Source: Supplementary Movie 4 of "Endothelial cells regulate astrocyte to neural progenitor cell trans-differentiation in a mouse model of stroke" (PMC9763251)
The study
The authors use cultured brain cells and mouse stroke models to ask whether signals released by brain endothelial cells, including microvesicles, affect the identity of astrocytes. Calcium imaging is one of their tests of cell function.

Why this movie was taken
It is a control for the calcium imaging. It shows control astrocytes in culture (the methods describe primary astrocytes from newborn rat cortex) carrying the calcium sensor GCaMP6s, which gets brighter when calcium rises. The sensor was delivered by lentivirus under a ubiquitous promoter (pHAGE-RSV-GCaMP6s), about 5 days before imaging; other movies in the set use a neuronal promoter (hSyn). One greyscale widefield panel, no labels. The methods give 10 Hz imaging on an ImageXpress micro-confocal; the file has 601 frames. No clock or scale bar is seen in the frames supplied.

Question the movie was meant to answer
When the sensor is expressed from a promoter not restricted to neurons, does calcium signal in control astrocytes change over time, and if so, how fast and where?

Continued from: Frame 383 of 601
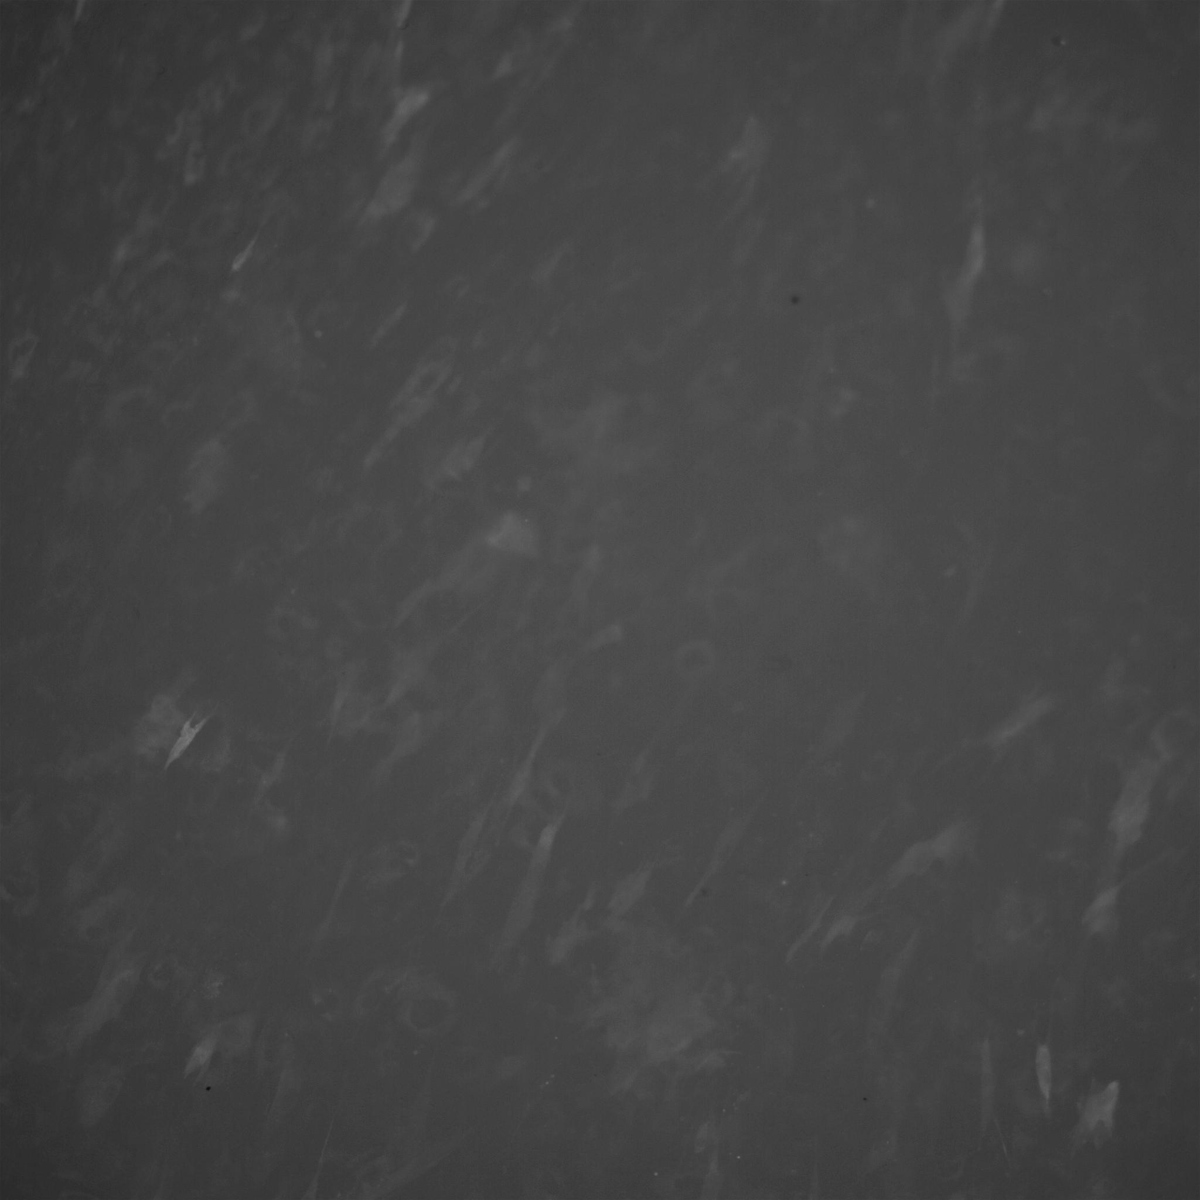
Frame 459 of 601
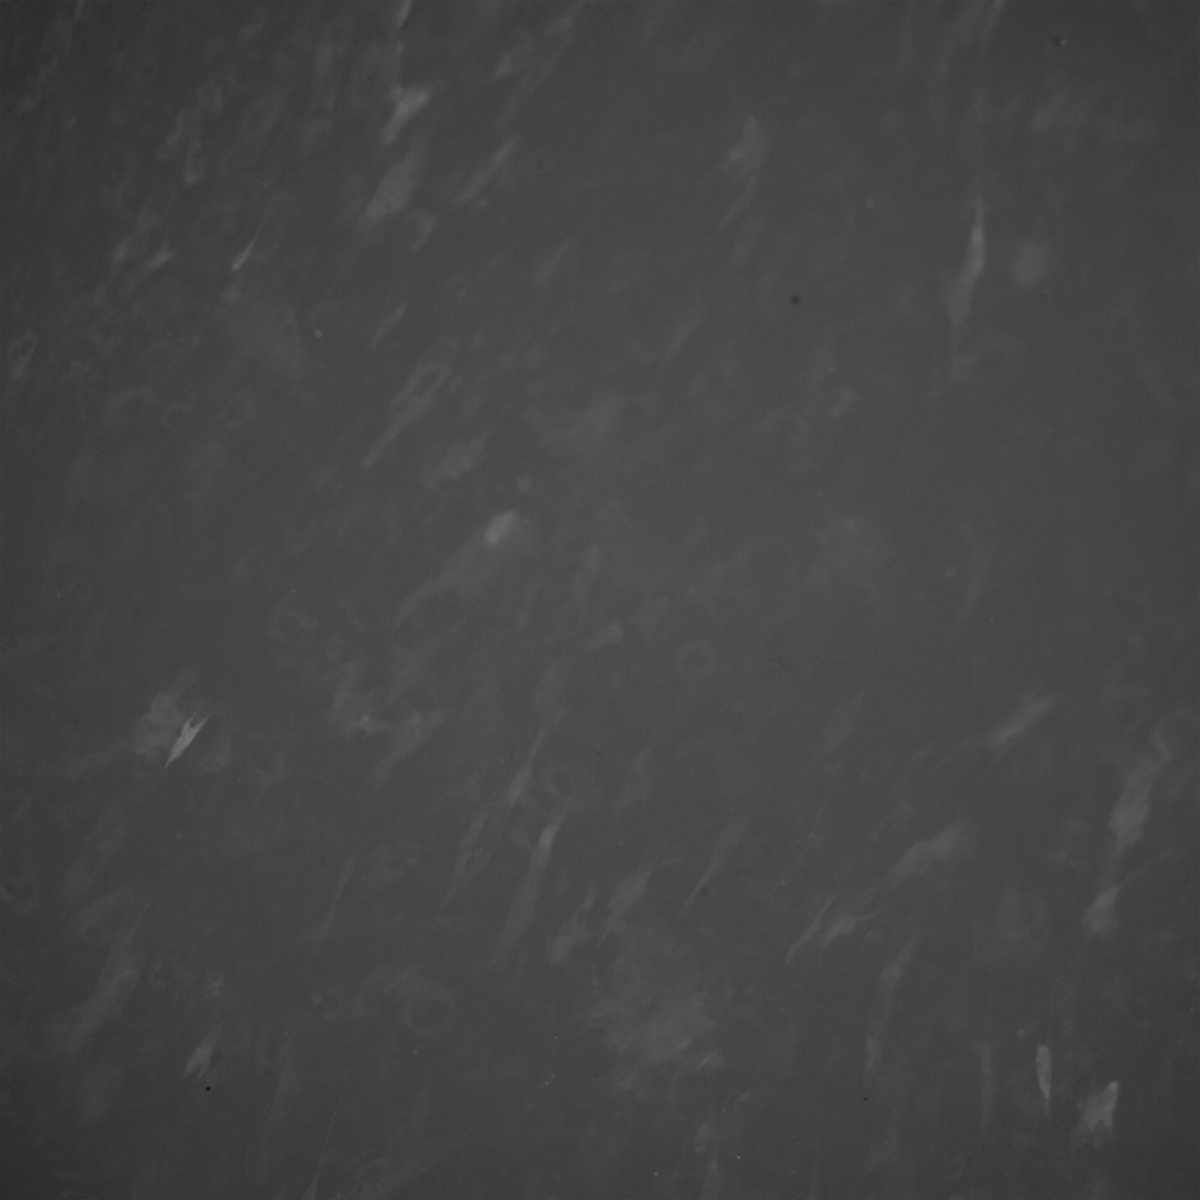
Calcium release and clearance continue cell by cell, and the new rise near the centre of the layer now turns uneven within the cell. GCaMP6s signal first fills the small, broad cell body, then becomes concentrated in a compact oval on one side over probably one to four seconds, while the rest of the body dims. The oval then fades only partly. Calcium may linger around or inside the nucleus after the thinner cytoplasm has been cleared, but a second cell lying against the first could look the same.

A rounded cell beside a slender cell elsewhere brightens early and stays lit, and a small, star-shaped cell nearer the compact bright spindle rises later, then begins to fade. Meanwhile, a broad, oval cell loses its signal over a few seconds until it nearly merges with the layer. The compact spindle stays bright throughout, so lost light cannot explain that decline. With no wave between them, these scattered rises still favour local triggers.

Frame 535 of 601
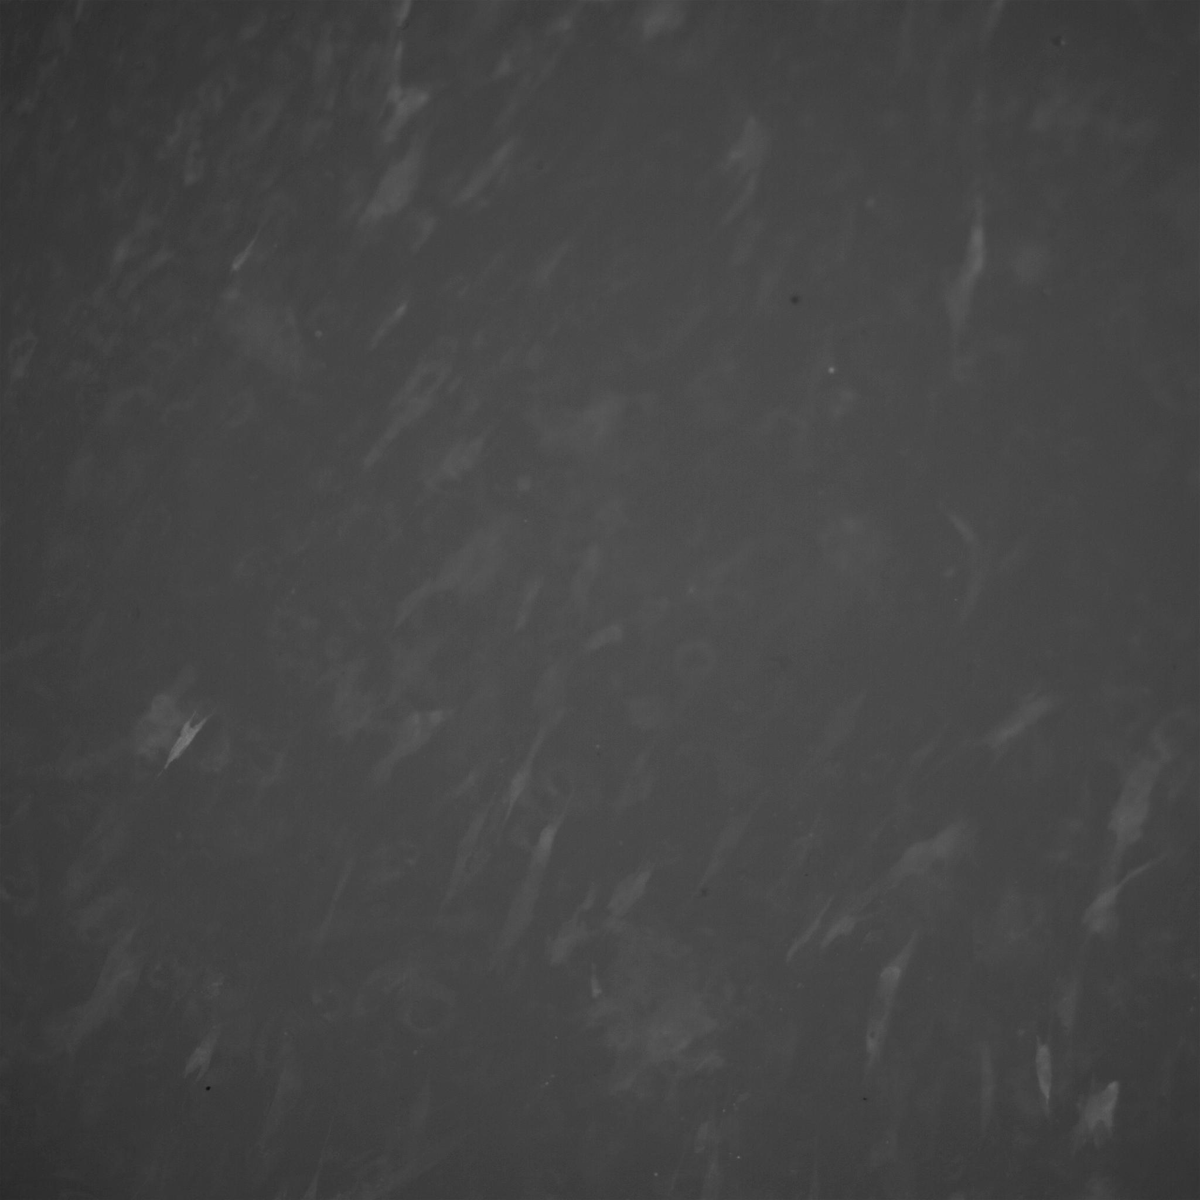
Calcium clearance advances in two astrocytes while fresh rises begin elsewhere, so the layer stays active without acting together. The compact oval near the centre loses its GCaMP6s signal steadily and has merged with the layer after probably three to six seconds. The rounded cell beside the slender cell also dims, though its neighbour stays lit. The oval's calcium therefore lingered longer than that of the cell body around it but was cleared in the end, whether it was a nuclear region or a separate cell.

Farther out, an elongated cell brightens first at one end, then climbs gradually at the other, while the middle of its body lags. Two separate starting regions suggest that store release, or calcium entry, can be set off at both ends of one cell. Near the branched cell, a slender process beside an already lit cell brightens over probably one to two seconds. Its faint outline was there beforehand, so calcium probably rose in it and it did not grow. A broad cell at another margin begins a strong rise just before the end.

The compact spindle remains bright, and no wave connects these changes, again favouring local triggers.

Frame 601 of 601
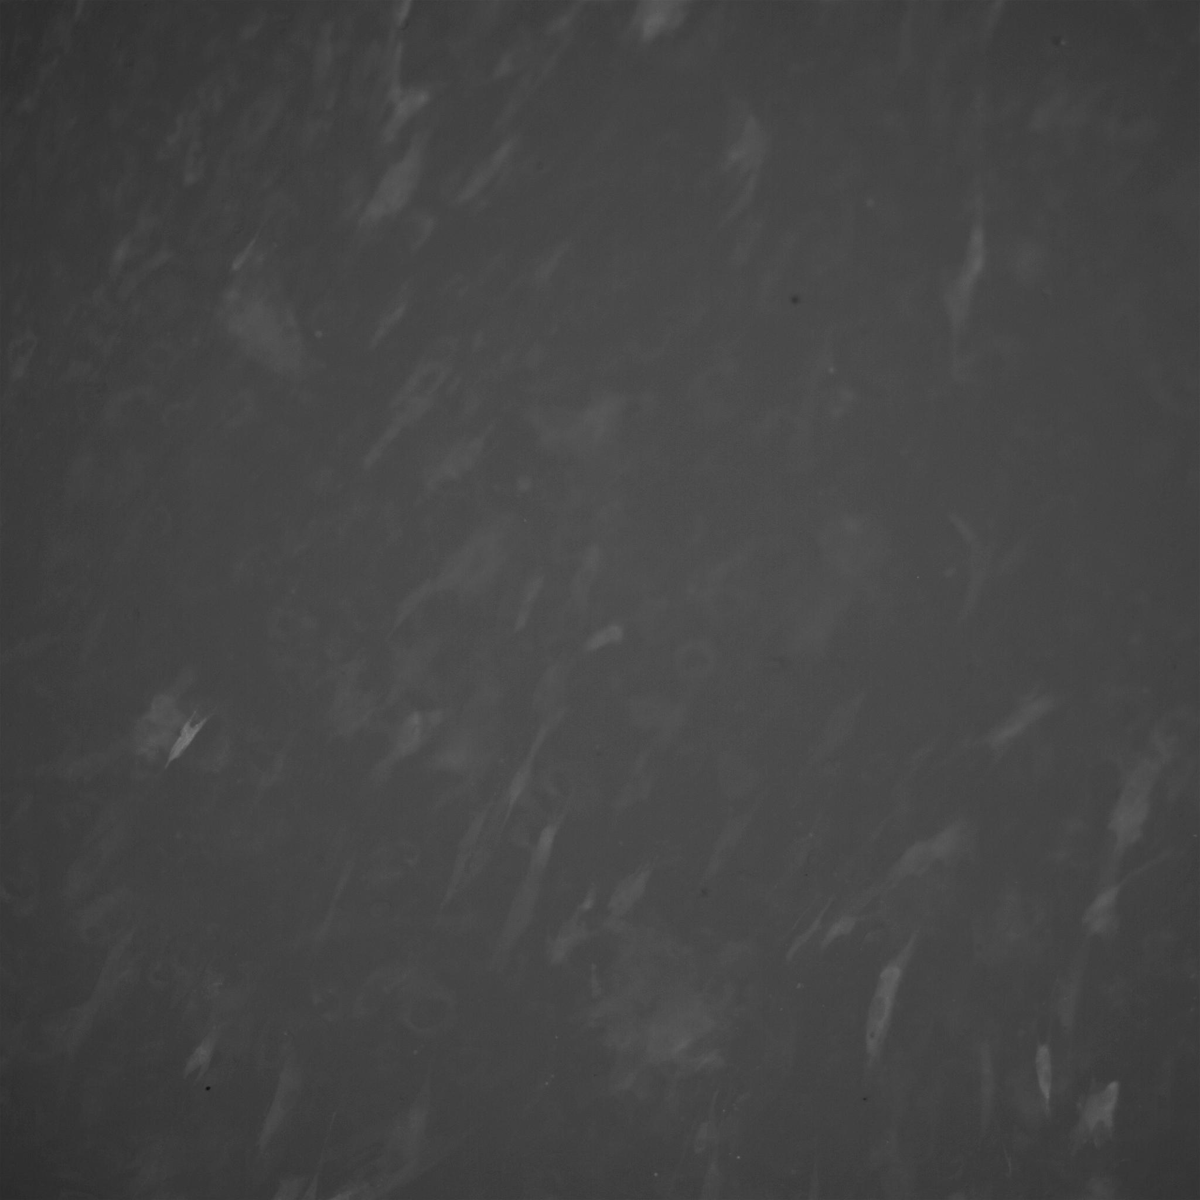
Calcium is still rising in several astrocytes while others clear it, so the control layer ends the movie active but unsynchronized. The mid-layer flat cell that rose and recovered early in the movie now brightens again, within probably one to two seconds. Its stores had evidently recovered enough, or entry resumed, for a second response. The elongated cell on the branched cell's side of the layer fills in through its middle, mostly over probably two to three seconds, and is still creeping up at the end. A dark oval within it is probably the nucleus, which largely excludes GCaMP6s; a smaller dark spot may be a vacuole. A small, compact cell near the centre climbs gradually. A broad cell across the layer, distinct from the broad cells that rose and faded before it, continues a slow rise, and the broad cell at the margin reaches a plateau.

The slender process near the edge fades in place within probably two to five seconds, supporting a calcium rise rather than growth.

No wave links these cells. Across the whole record, probably 30 to 60 seconds, signals change over seconds within single cells, as expected of astrocytes and unlike rapid neuronal spiking. The source of the calcium remains unknown.

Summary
Control cortical astrocytes carry GCaMP6s, which brightens when calcium enters the cytosol or leaves its stores and dims as pumps clear it. The whole record probably lasts 30 to 60 seconds. Activity starts almost at once: by frame 61 three broad, flat cells are clearly rising, each from one end or spot across its body, and by frame 155 they are fading while others rise. Spindle-shaped cells follow by frame 231, a broad cell by frame 307 and a small central cell near frame 383. By frame 601 an elongated cell, a compact central cell and several broad cells are lit, and one flat cell that rose early is rising a second time. No wave joins them.

Two kinds of change run together. The ring-like cells fade smoothly to about a quarter of their starting contrast, which is mainly bleaching. The branched cell fades differently: its far end brightens before falling, its body loses signal fastest around frames 231 to 307, and the fall stops near frame 350 while the rings still fade. It probably began with raised calcium, although an overlapping cell cannot be excluded.

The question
Yes, GCaMP6s signal changes over time in control cells, in scattered individuals rather than across the layer. The fastest rises take probably one to two seconds and the slowest ten or more. Most measured transients last roughly four to ten seconds at half height, with extremes of about 3 and 23. Many spread visibly within a cell. Spontaneous, slow, store-dependent calcium changes are known in cultured astrocytes (PMC387267). In an astrocyte cell line they recur about every 30 seconds (PMC9364045), so the single clear repeat here is unsurprising in a record this short. The movie does not establish exact speed, because the file timing is unsure. Overall brightness is also the same in every frame, which suggests it was evened out before publication, so absolute loss cannot be read. It cannot show the calcium source, whether every active cell is an astrocyte, or how control cells differ from treated ones.

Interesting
First, the ring-like cells fade by the same fraction in the companion movie of control astrocytes with the neuronal-promoter sensor, where comparable rises are not seen. The fade is therefore probably bleaching of autofluorescence or basal sensor, not recovery from a disturbance. The rises seem to need the ubiquitous promoter, although virus type also differs (AAV against lentivirus). Uninfected cultures and a calcium-insensitive fluorescent protein would settle it.

Second, rises often start at a tip or spot and fill the cell, in about a second in the oval cell but over probably seven seconds or more in the pointed cell and a slender one. Different densities of IP3 receptors or different cell types could explain this; I am unsure. Blocking IP3 receptors or removing external calcium, then staining the same field for GFAP, PDGFRα and neuronal markers, would tell.

Third, three broad cells rise within probably the first three seconds. This may be chance, or the light or handling may have triggered them. The early cluster is clear, its cause is not. A dim-light start and a longer baseline would test it.

